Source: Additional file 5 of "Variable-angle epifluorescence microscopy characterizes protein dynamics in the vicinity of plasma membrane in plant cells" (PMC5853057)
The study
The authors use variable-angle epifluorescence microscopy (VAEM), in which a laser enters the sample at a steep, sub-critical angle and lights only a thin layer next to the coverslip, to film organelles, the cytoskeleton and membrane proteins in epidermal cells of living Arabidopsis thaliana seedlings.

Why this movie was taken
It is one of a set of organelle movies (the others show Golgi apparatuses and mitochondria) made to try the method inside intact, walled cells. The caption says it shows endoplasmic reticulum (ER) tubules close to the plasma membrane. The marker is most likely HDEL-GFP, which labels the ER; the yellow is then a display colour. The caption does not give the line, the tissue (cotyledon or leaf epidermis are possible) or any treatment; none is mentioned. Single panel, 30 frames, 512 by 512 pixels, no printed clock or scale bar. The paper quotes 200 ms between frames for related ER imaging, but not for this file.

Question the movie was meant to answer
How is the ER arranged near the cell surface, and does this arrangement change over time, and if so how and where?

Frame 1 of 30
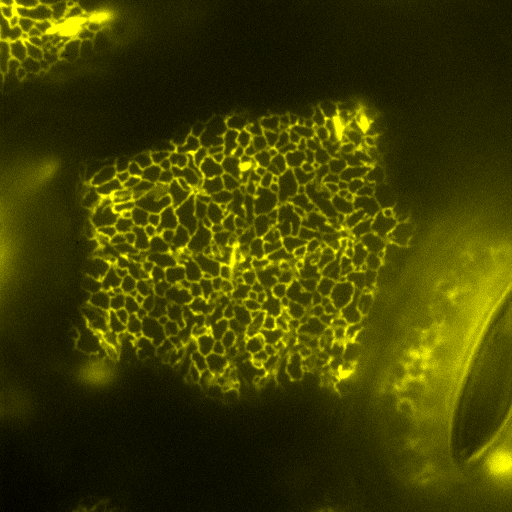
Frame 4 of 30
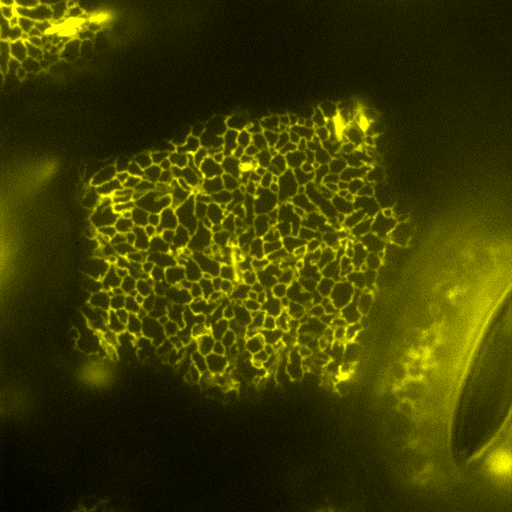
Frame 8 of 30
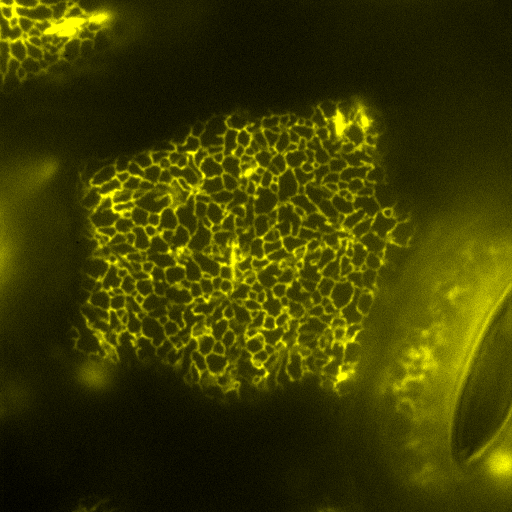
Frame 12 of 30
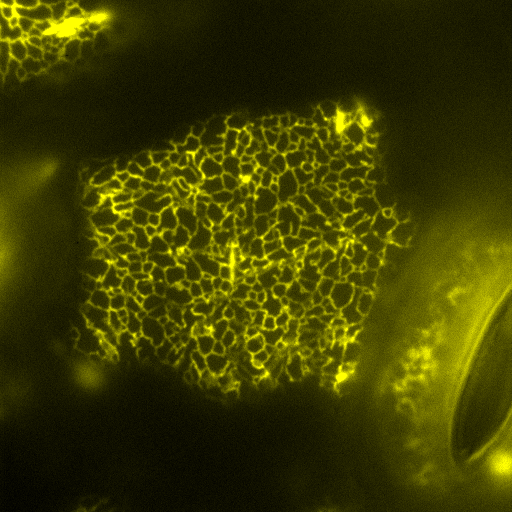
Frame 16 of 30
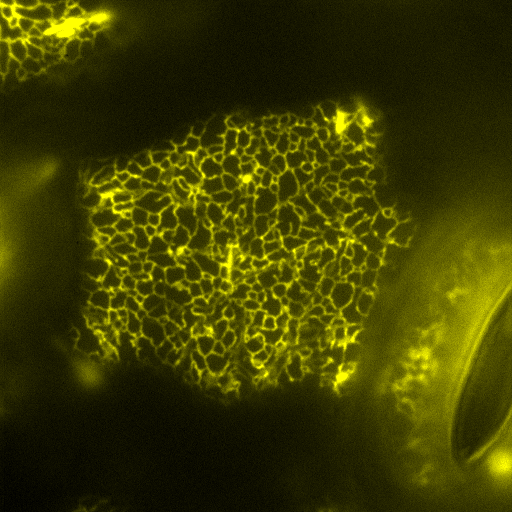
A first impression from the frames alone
Dense ER nodes sit at the ends of straight active lines, as if organised by hidden tracks. Seen: most of the mesh is irregular polygons, but the densest or most changeable sites seem joined in pairs by straight streaks. A hazy band runs from dense patch to hub, a short crosswise haze runs from a bright node pair to the rod's top, and the oblique line runs from the rod toward a spoke-like convergence on the guard-cell side. Known: plant ER follows actin bundles and is moved by myosin XI. Inference: membrane may collect where tracks end, cross or meet contact sites, so a few tracks would set where remodelling happens. The notes treat the lines mainly one by one; the shared layout is the new point.

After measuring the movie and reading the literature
Straight ER lanes stream; bright clumps not at ends
In one plant epidermal cell, membrane of the endoplasmic reticulum moves one way along at least one straight lane, as plant ER is already known to do, and bright ER clumps were not found at lane ends more often than chance.

What could not be tested comes first: no movie shows ER together with actin, so hidden tracks remain an inference. Everything below is from one cell in one movie.

The ER, marked with HDEL-GFP, forms a mesh under the surface of an Arabidopsis epidermal cell beside a guard cell. The reader saw three straight lines joining dense nodes. Two of three are more active than random lines: an oblique lane toward a star on the guard-cell side, and a band from the left patch to a hub. Only the oblique lane has firmly one-way motion (P=0.007 against 150 random lines). The band's direction is borderline (P=0.073). The third line, node pair to rod top, fails both tests. The image is steady. Since the lines were picked by eye, motion regions were picked again from the first half of the movie and tested in the second: the oblique region kept its direction (0.186 against 0.025 elsewhere). Seven of eight regions had the same sign, one of them near zero; the ER body did not. A simple line filter was weaker evidence, with the oblique lane only level with its null.

The shared layout is not supported. Lanes found from motion alone end 31.2 px from the nearest dense node, against 31.8 px for random nodes. Across five thresholds and 3 to 8 lanes, P ran from 0.12 to 0.81. The test would usually catch a link at half of all ends (70-93%), but not at a quarter (27-42%), so a weak link stays open. The named lines do fit the top 20 nodes, but they were drawn between bright nodes. The oblique activity seems to continue past the rod, and while the hub brightened, the star dimmed.

The paper shows part of this. Figure S1A is the same cell; arrows mark two bright objects as ER bodies, and its inset shows the rod collapse. The rod is not labelled an ER body. The passages read do not mention lanes, and Additional file 1 gives no frame interval.

The best reading is ordinary ER streaming. Optical-flow work in tobacco found a slowly moving mesh with occasional rapid movement along strands, above 2.5 um/s on cortical actin; a review names this bulk flow. Our estimate of 2-3 um/s agrees only if frames are 200 ms apart, which is assumed. What remains new is a negative test in one cell. A second, weaker lane moves toward the same star (P=0.02), and whether such meeting points are fixed hubs would need ER, actin and contact-site markers together.

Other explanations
1. Tracks place dense nodes at their ends or meetings (the reader's idea): about 7%. For: the oblique lane and, more weakly, a second lane move toward one star; the hub brightens (1.33 to 1.42). Against: no non-circular enrichment; the star dims (1.42 to 1.33); the node pair link fails; oblique activity passes the rod. Not excluded: a weak link involving about a quarter of ends, since power there was only 27-42%.
2. Chance layout joined by eye in a dense mesh (295 local maxima): the likely reason for the shared layout, about 80%. It does not explain the oblique lane's held-out motion.
3. Focus, drift or light-path artefact: about 3%. Drift is 0.05 px or less, patches move in different directions, and time-shuffling removes most directed signal.
4. Deeper strands entering and leaving the thin lit layer: may add to the haze; cannot be separated in one focal plane.

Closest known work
Nearest: PMC6395764 (passages opened): optical flow of GFP-HDEL in tobacco leaf epidermis; small local motion in most of the mesh, occasional rapid movement along cytoplasmic strands, >2.5 um/s on cortical actin strands, persistent nodes. Same: directed lanes in a slower mesh. Differs: drug-tested; the passages read do not test whether nodes sit at lane ends. Left as new: only that negative test in one cell.
PMC7094074 (passages opened): review defining actin- and myosin-driven bulk flow as long dense strands, apart from remodelling around fixed nodes.
PMC5100027 (passages opened): SYT1 contact-site puncta often lie along actin filaments, not specifically at ends.
PMC4033215 (passages opened): myosin XI and ER persistency.
PMC5853952 (passages opened): ER movement and streaming under plasmolysis.
PMC5441911 (searched, no matching passages). PMC5216105 (review, not opened).

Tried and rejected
Nodes at lane ends, with motion lanes, variance lines and hand-named lines, random nodes, random lanes and planted controls: no non-circular enrichment, good power only for a strong link. Gain of brightness at lane ends: hub up, star down. Node pair to rod top: fails. Held-out direction: oblique passes, ER body and one left patch do not. Drift, duplicates and bleaching: not the cause. Actin movie: straight bundles and star-like crossings exist in another sample; this makes actin tracks plausible, no more.

